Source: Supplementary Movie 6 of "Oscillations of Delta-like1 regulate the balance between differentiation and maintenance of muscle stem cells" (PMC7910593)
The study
The authors examine how the Notch ligand Dll1 is expressed over time in mouse muscle stem cells, using bioluminescent reporters in single cells, in contacting cells and in cell clusters (spheres), and they compare wild-type with mutant cells.

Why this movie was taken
It shows the mutant condition in sphere culture. Muscle stem cells came from tamoxifen-treated TxDll1f/type2 mice; the type2 allele carries an inserted Dll1-luciferase cDNA that lengthens the Dll1 transcript, adding about 0.1 h to transcription time. A few cells were co-transfected with a Dll1 reporter (EpDll1-NanoLuc) and nGFP, then cultured with untransfected cells on a non-adhesive surface. Left panel: NanoLuc bioluminescence (white), reporting Dll1 expression; firefly luciferase from the mutant allele uses a different substrate. Right panel: bright field (grey) with GFP (green), marking the transfected cell. Images every 10 min, 5 min bioluminescence exposure; printed clock (h:min) runs from 00:00 to 11:30. No scale bar in the frames.

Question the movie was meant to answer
How does the Dll1 reporter signal of a single marked cell behave over time among mutant cells?

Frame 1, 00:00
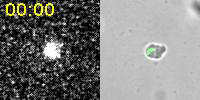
A small clump of mouse muscle stem cells sits unattached, and one marked cell is clearly expressing its Dll1 reporter. Dll1 is a membrane ligand that activates Notch on touching neighbours. Notch then induces Hes repressors, which shut down Dll1 and their own genes. Because these messengers and proteins are short-lived, the delayed feedback can oscillate; in wild-type activated muscle stem cells, Dll1 is known to pulse every two to three hours, which helps balance self-renewal against differentiation.

Here the neighbours carry the type2 allele, whose longer transcript makes Dll1 arrive about 0.1 h (6 min) late. The marked cell is mutant too, but its reporter reads promoter activity through NanoLuc. The experiment asks whether that small delay in cell-to-cell signalling is enough to disturb the rhythm; coupled-oscillator theory predicts that certain delays damp it.

At the start no border between cells is resolved: the compact body with its small side bulge could be only one or two cells, so contact signalling is possible but not shown. The nGFP nucleus lies at one side, and the NanoLuc spot overlies the body, centred nearer that side. The reporter is therefore on. Its core is saturated, but on a display stretched enough to show the background noise, so saturation does not mean strong expression. One time point cannot separate the peak of a pulse from steady output.

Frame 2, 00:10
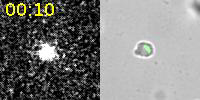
The marked cell is still expressing its Dll1 reporter, while the whole clump has swung round beneath the signal. The nGFP nucleus has gone from one end of the clump to the other, and the small bulge now lies on the opposite side. With nothing to grip on the non-adhesive surface, the body probably turned as a unit, by passive drift or by its own contractions. If it holds more than one cell, they have stayed together, so Dll1–Notch contact is still possible.

The turn also tests the source of the light: the centre of the NanoLuc spot stays on the nGFP side although the bulge has changed sides, modest support for the marked cell as the reporter source.

The spot looks slightly broader, but movement during the 5-min exposure or noise around a saturated core could cause this, so I would not call it a rise in Dll1 transcription. Ten minutes is only a small fraction of a two- to three-hour wild-type cycle, too short to tell pulsing from steady output.

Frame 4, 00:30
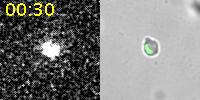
The clump keeps tumbling while the marked cell holds its Dll1 reporter on. The small bulge swings through about half a turn by 00:20 and roughly another quarter turn by 00:30, with the nGFP nucleus staying largely on the side away from it. The body therefore turns as one, probably because its parts adhere to each other but not to the dish. If it holds more than one cell, contact is kept, so Dll1 and Notch could still meet, though bright field cannot show signalling.

NanoLuc light looks slightly more compact at 00:20 and fuller at 00:30. A cell that tumbles during each 5-min exposure would blur by about this much, so this is not evidence of a pulse.

The light is centred nearer nGFP at 00:20 but close to the middle of the clump at 00:30. Because the spot is about as broad as the clump, assigning it to one cell rests mainly on nGFP co-transfection. The number of partners is also uncertain, since the bulge could be a small cell or a bleb.

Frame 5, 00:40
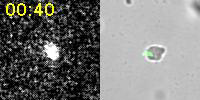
The marked cell keeps its Dll1 reporter on while the clump rolls and drifts again. The nGFP nucleus now lies at one end, opposite an angular projection that is probably the earlier bulge, so the body still seems to turn as one. The clump also looks longer and more angular. It may be presenting a different side, or its cells may be changing shape through cortical contraction; a single view cannot separate these. The clump stays in one piece, so Dll1–Notch contact is still possible.

Part of the nGFP signal falls outside the cell outline, most likely because the clump moved between the fluorescence and bright-field exposures, rather than because the nucleus left the cell. That mismatch also weakens any attempt to place the NanoLuc light within one cell.

The NanoLuc patch is now the smallest so far, roughly a fifth smaller than at 00:20 and more compact than at 00:30. Its core is still saturated and its light only slightly below the opening range, so this could be the first sign of falling Dll1 promoter activity or just frame-to-frame variation.

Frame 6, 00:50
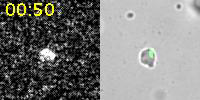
The marked cell's Dll1 reporter has dropped. The NanoLuc patch is clearly smaller and grainier, and its saturated core covers only about half the area it did ten minutes earlier. Summed over the patch, the light is near 60% of its opening level, and because the earlier cores were clipped the true fall is probably larger. Falling promoter activity, for instance through Hes repression, would do this as short-lived reporter mRNA and NanoLuc decay. Rotation during the exposure could add to it, so one frame does not yet show the falling side of a pulse.

The clump has rolled roughly another quarter turn as one body. The nGFP nucleus and the pointed projection have swung the same way by similar amounts, so the projection belongs to the clump. The nGFP signal now lies nearly inside the outline, which supports movement between exposures as the cause of the earlier mismatch. The outline is rounder apart from the point, which favours a changed viewing angle over lasting elongation, although cortical remodelling could contribute.

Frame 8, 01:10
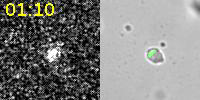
The marked cell holds its Dll1 reporter at the reduced level reached at 00:50. The NanoLuc patch frays at 01:00 and fills slightly at 01:10, but the summed light is unchanged at about 60% of the opening level; the saturated opening makes this a minimum estimate of the fall. If transcription is being repressed, for instance by Hes proteins induced through Notch, the light would stay low like this as existing reporter mRNA and NanoLuc decay. The nGFP signal is at least as strong and fuller, so the cell has not been lost or left focus, but stable nGFP cannot report such rapid promoter changes. Three dim exposures in a row make noise or a single roll weak explanations, though changing substrate supply remains possible; without a rebound this is not yet a pulse.

The light has moved with the drifting clump, which keeps its pointed end. The nGFP nucleus has swung further than the point, so strictly rigid turning in the image plane no longer fits: the clump may be rolling in depth, or the nucleus or cells may be shifting within it. The clump stays together, leaving Dll1–Notch contact possible.

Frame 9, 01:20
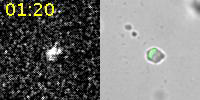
The marked cell's Dll1 reporter has weakened further. The NanoLuc patch is smaller than at 01:10, with ragged lobes, and its summed light is the lowest so far, about half the opening level. It still stands out because the surrounding noise is lower, so its sharper look is not a rebound. The fall since 00:40 now spans four exposures, as expected if the promoter has been turned down and reporter mRNA and NanoLuc are decaying; Hes repression would produce this but is not seen here.

The clump has stayed almost in place, with its pointed end turning only slightly. The nGFP signal fills the side opposite the point, and an oblique division separates it from the unlabelled part. This fits a marked cell pressed against at least one neighbour, a contact where Dll1 and Notch could meet, though cell borders are not resolved. The light is centred nearer the nGFP side, modest support for the marked cell as its source.

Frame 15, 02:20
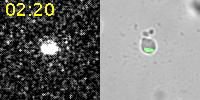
The marked cell has sat in a trough of Dll1 promoter output and then flared back up. The NanoLuc light stays weak and grainy, at about half the opening level, through 02:00, edges up at 02:10 and jumps to a large saturated patch at 02:20. Such a rebound fits Hes decaying and releasing the promoter, though Hes and Notch are not seen here. Rolling could redistribute light, but is unlikely to explain more than an hour of low signal with nGFP still bright. The bright patch is only one exposure so far.

The clump swings about a quarter turn, nGFP side and point together. The light is elongated along the nGFP-bearing side both when dim and when bright, strengthening the case for the marked cell as source. Two small dark bodies that had been drifting free nearby come up to the pointed end by 02:20. The spark beside the clump at 01:50 lasts one frame and is probably a cosmic ray.

High-to-high spacing is roughly two hours, near the wild-type period, but one dip cannot show whether the mutant cell keeps a regular rhythm.

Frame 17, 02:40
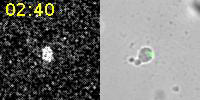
The marked cell's Dll1 reporter has fallen straight back after its flare at 02:20. NanoLuc light shrinks at 02:30 and again at 02:40, when its formerly solid core turns grainy and the signal is about as weak as in the trough before the flare. The flare therefore lasted only about 10 to 20 min, short even for quickly turned-over reporter mRNA and protein. It may have been a brief burst of transcription within a longer low phase rather than a full pulse. However, nGFP is also fainter and more diffuse, so tilt or defocus may contribute to the loss.

The clump turns about a quarter turn as one body. The long axis of the light swings with the nGFP-bearing side, further supporting the marked cell as its source.

The two small bodies that drifted in now travel with the clump at the opposite pole, so they have become attached. They look too small to be whole cells and are probably free cell fragments or debris that stuck there, so they are unlikely to be Dll1–Notch partners. The pointed projection itself is no longer seen on the rounder main body, as expected of a bleb or a changed viewing angle.

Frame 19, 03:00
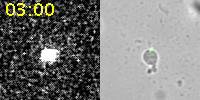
The marked cell's Dll1 promoter has switched on strongly again. NanoLuc light starts to recover at 02:50 and becomes a broad, solid, saturated patch at 03:00, back at its opening level. Apart from the flare at 02:20, the reporter had been low since 00:50, so this ends a low phase of about two hours. Release of the promoter as Hes decays would fit, though Hes is not seen; uneven, bursty transcription could explain why the flare came first. Tilt cannot easily explain the rise, since nGFP is clear at 02:50 but faint at 03:00, when NanoLuc is strongest. With one long low phase and one flare, the two-hour spacing I gave is unreliable.

The clump turns about a quarter turn, then swings slightly back. The light's long axis follows the nGFP-bearing side, again pointing to the marked cell. The two small bodies stay attached but emit no distinct light, and their slight rearrangement fits loosely stuck fragments.

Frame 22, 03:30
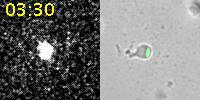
The marked cell keeps its Dll1 promoter active, with no sign yet that repression has returned. NanoLuc light stays a solid, saturated patch at 03:10, 03:20 and 03:30, varying only within frame-to-frame noise. Output has now been high for four exposures in a row since 03:00, so this active phase is already longer than the flare at 02:20. Hes levels in this cell are probably low, though Hes is not seen, and the saturated display could hide a slow rise or fall.

The clump turns well over a quarter turn between 03:10 and 03:20, with nGFP and the small attached bodies swinging together. nGFP goes from faint to a sharp band while NanoLuc barely changes, so its brightness probably tracks nuclear orientation or focus. This weakens tilt as the cause of the 02:40 low.

The smooth, tapered main body shows no clear border between cells. It could be one or two cells, which leaves Dll1–Notch contact uncertain.

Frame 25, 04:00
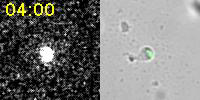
The marked cell is holding its Dll1 promoter in the active state, with no visible return of repression. NanoLuc stays a solid, saturated patch throughout. It looks slightly smaller and rounder at 04:00, but this is within earlier frame-to-frame variation, and saturation would hide a modest decline. Output has been high for about an hour since 03:00. The last low phase ended near 02:50, so a wild-type rhythm of two to three hours should bring another fall by about 05:00 to 06:00. A much longer plateau would suggest damped or irregular oscillation, but that cannot be judged yet.

The clump turns little until 04:00, when its main body looks rounder and nGFP spreads from a sharp band into a faint crescent. This probably reflects tilt or defocus, since NanoLuc barely changes, although cortical rounding is possible. The small bodies appear less closely joined to it, perhaps by a thin tether. The cell-sized or smaller body drifting nearby makes no visible contact, so it offers no evident Dll1–Notch partner.

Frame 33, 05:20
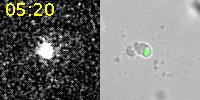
The marked cell is keeping its Dll1 promoter active at a time when a wild-type cell would be nearing or entering repression. NanoLuc remains a solid, saturated patch that even broadens gradually to about 05:00, and no trough appears by 05:20. High output has now lasted over two hours. If the display scale is fixed, a fall as deep as that between 00:50 and 02:50 would have shown, so a regular two- to three-hour rhythm of that depth is starting to look less likely. Sustained expression fits damped feedback, with Hes perhaps too low or too steady to drive cycles, but saturation could hide shallow pulses.

The drifting body seen earlier out of contact has since reached the clump's unlabelled end, lying beside it by 04:50 and seemingly touching it at 05:10 and 05:20. It could be a small cell or a fragment, and adhesion is unproven. NanoLuc does not visibly respond, though 30 minutes is short for Notch to induce Hes and lower the reporter. A curved boundary beside the compact nGFP nucleus again makes two cells plausible.

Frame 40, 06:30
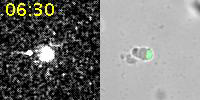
The marked cell keeps its Dll1 promoter active, with only a shallow dip and no return to a trough. NanoLuc drops by about a fifth at 05:30 and 05:40, then recovers by 06:00, staying a solid, saturated patch throughout. The dip could be weak, damped repression or a change in orientation. High output has now lasted three and a half hours, longer than a whole wild-type cycle, making damped or irregular feedback more likely than a regular deep rhythm. A steady Hes level too low to silence Dll1 could produce this plateau, but Hes is not measured.

The body at the unlabelled end stays against the clump for over an hour, shifting slightly beneath it, so adhesion is now more likely. NanoLuc shows no lasting fall, so this contact brings no strong repression; the body may be a fragment, or may not reach the marked cell. The clump has almost stopped turning, and transverse boundaries again suggest at least two cells, keeping Dll1–Notch contact plausible. The separate streaked flash at 06:30 is probably a cosmic ray, not a second expressing cell.

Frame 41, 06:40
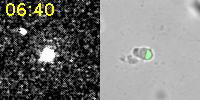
The marked cell is still holding its Dll1 promoter active, and nothing in this interval suggests that repression has begun. NanoLuc remains a saturated patch of about the same area, and its more angular edge is within the usual frame-to-frame variation. The plateau begun at about 03:00 therefore continues, consistent with damped or irregular feedback, though saturation could still hide shallow pulses.

The light is centred toward the compact nGFP nucleus rather than the unlabelled end, again supporting the marked cell as its source. The clump barely turns, so this comparison is less affected by tumbling than the early ones. The attached body and a smaller fragment beyond it shift slightly but stay beside the unlabelled end, fitting a loose, flexible attachment. They give no distinct NanoLuc light.

The 06:30 flash has vanished, supporting a cosmic ray; the new one, farther off with no cell beneath it, is probably another.

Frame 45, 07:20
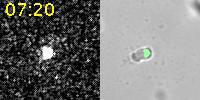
The marked cell's Dll1 promoter may be easing down from its long plateau, though it is still clearly active. NanoLuc holds its usual area to 07:00, then narrows at 07:10 and shrinks to a compact, still saturated patch at 07:20, about a third below its level at 06:50. nGFP stays bright and full, so the cell has not been lost. A smaller patch would fit partial repression, perhaps by Hes, with reporter mRNA and protein decaying. However, two frames are little evidence, and the clump has tilted slightly and gained a brighter halo, so its height or orientation may have changed. Only further dimming would make this a second trough, and it would come more than four hours after the end of the first, well off a two- to three-hour rhythm.

The attached body and fragment fade by 07:10 and leave only a faint trace at 07:20. They may have detached, left focus or slid beneath the clump, so I judged adhesion too readily. The clump now shows a slight waist between labelled and unlabelled lobes, favouring two cells in contact and keeping Dll1–Notch exchange plausible.

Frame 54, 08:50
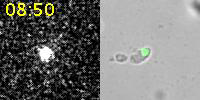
The marked cell keeps its Dll1 promoter active, but at a somewhat lower level than before. The decline seen at 07:20 stops and partly reverses: NanoLuc is fuller by 07:40 to 07:50 and then holds a solid, saturated patch through 08:50 at roughly four-fifths of its 06:00 to 07:00 output. This is a shallow step, not a trough. Output has not fallen to the early trough level for nearly six hours, two or more wild-type cycles. That strengthens the case for damped feedback, in which Hes, unseen here, may sit too low or too steady to silence Dll1, though saturation could still hide shallow pulses. The light remains centred close to the nGFP nucleus, as expected if the marked cell is its source.

The unlabelled lobe changes more than the marked one. By 08:00 to 08:20 it is a pale, rounded body with a weak edge while the nGFP end stays crisp. It may have tilted out of focus, but swelling or blebbing of a stressed neighbour would look similar, and loss of a healthy partner would weaken Dll1–Notch exchange.

A body with a smaller fragment reappears in sharp focus by 07:50 beyond the unlabelled end, so the earlier one had probably left focus or been hidden. It swings into line with the clump but stays behind a narrow gap, so no Dll1–Notch contact is evident.

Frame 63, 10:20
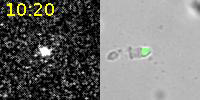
The marked cell first raises its Dll1 promoter output and then lowers it sharply. NanoLuc broadens from 09:10 and is back at its fullest by 09:30, matching the level before 07:00. It then declines at every exposure from 09:40 to 10:20, losing about half its light in 50 min and reaching the level of the early low phase, though its core is still bright. nGFP remains full and bright, so loss of the cell or gross defocus is unlikely. Renewed Hes repression would lower the light as short-lived reporter mRNA and protein decay, but shrinking substrate supply or failing cell health could do the same. This is deeper than the dip at 07:20, making it probably the second trough, but it comes more than seven hours after the first ended. That does not fit a regular two- to three-hour rhythm.

The unlabelled end separates into two small bodies beside a gap by 09:40, then looks flat and joined again at 10:20, which suggests loosely attached blebs or fragments being rearranged or turned. The detached neighbour pivots so that its fragment faces the clump, but it stays across a gap, with no evident Dll1–Notch contact to explain the dimming.

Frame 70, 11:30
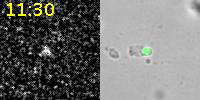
The marked cell has turned its Dll1 reporter down further than at any earlier time. NanoLuc recovers only slightly at 10:30, still well below the plateau, then falls almost steadily: compact by 11:00, ragged at 11:10 and only a grainy remnant at 11:30, below the early trough. The fall that began after 09:30 therefore continues. After 10:30 the light halves in roughly half an hour, a rate that short-lived reporter mRNA and protein could give after renewed repression, perhaps by Hes.

Failing health is a real alternative. As the light falls, the nGFP region rounds up, the unlabelled end keeps only a weak edge and small dark bodies stand out beside the clump. The detached neighbour keeps its sharp rim, so a general loss of focus is unlikely, although the clump itself could have tilted or shifted in height. Persistent nGFP argues against loss of the cell. NanoLuc needs no ATP [PMC11878008], so energy loss alone would not dim it directly, but failing synthesis or substrate supply could.

The movie ends without a rebound. The early low phase ended near 02:50 and this one began after 10:00, so more than seven hours separate them and this mutant cell shows no clear two- to three-hour rhythm. That supports disrupted oscillation, but one saturated trace cannot prove that the 6-min delay caused it.

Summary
In activated muscle stem cells, Dll1 on one cell activates Notch in its neighbours. Notch induces Hes repressors, which switch off Dll1 and their own genes. Short-lived products and delays let this loop oscillate, and in wild-type cells Dll1 is known to pulse every two to three hours. Here the type2 allele makes Dll1 arrive about 6 min late.

The nGFP-marked cell started with its NanoLuc reporter on (00:00), dropped by 00:50 and stayed low, at about half the opening light, until 02:50, apart from one brief flare at 02:20. It switched back on by 03:00 and stayed high for about seven hours, with only shallow dips at 05:30 and 07:20 and a slightly lower stretch to 09:00. After a last high at 09:30 it fell, paused at 10:30 and sank to a remnant at 11:30, with no rebound before the movie ended.

The clump tumbled early, then turned little from about 05:30. Free fragments drifted in and stuck to its unlabelled pole by 02:30. The marked cell probably touched at least one unlabelled cell, but the number of partners was never settled. Notch and Hes activity were not visible.

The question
The movie answers it partly. The marked mutant cell's Dll1 reporter did not pulse regularly: one low phase (00:50–02:50), a plateau of about seven hours (03:00–10:00) and a final decline (11:30). If the display scale is fixed, repeated deep two- to three-hour troughs would have shown. In the study's wild-type sphere movie, the same reporter rises and falls severalfold, with peaks near 01:20, 03:50, 06:00 and 07:30 and later ones near 12:00 and 13:50, so deep pulses are visible in this assay, though wild-type spacing is not perfectly even.

The study's other mutant movies suggest that contact matters. A single mutant cell on a fibre still switches its Dll1-luciferase fully on and off, whereas a touching mutant pair stays on for hours and then declines slowly. Together these support damped or irregular Dll1 expression among coupled mutant cells rather than an oscillator that cannot run. Saturation could hide shallow pulses during the plateau, and the final fall could reflect failing health. With one cell per movie, a much smaller clump than the wild-type sphere and uncertain contacts, this movie cannot show that the 6-min delay was the cause.

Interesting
First, the light flared for about 10 to 20 min at 02:20 inside a two-hour low phase, then fell back to trough level before the lasting rise at 03:00. This could mean a brief transcription burst before the promoter was fully released, or a lucky orientation of the tumbling cell. I have low confidence, since it is essentially one exposure. Unsaturated intensity traces with a Hes1 reporter, in a cell held still, would test it.

Second, the final dimming accompanied rounding of the nGFP region, after the unlabelled lobe had turned pale with a weak edge (from 08:00, and again from 10:20), while a nearby detached body kept its sharp rim. This could mean the clump was failing rather than the cell repressing Dll1. However, the light halved in roughly half an hour, about as fast as the reporter falls after each wild-type pulse, which ordinary repression would explain. I have low confidence in either reading. A viability dye, fresh substrate and a constitutive luciferase control would separate them.

Third, a drifting body lay against the unlabelled end from about 04:50 to 07:00 without a lasting fall in NanoLuc. It may have been a fragment, or signalling may not have reached the marked cell. I have low confidence, since adhesion and identity are unproven. Membrane labels, a Notch reporter in the marked cell and controlled pairing with Dll1-expressing or Dll1-null cells would test it.

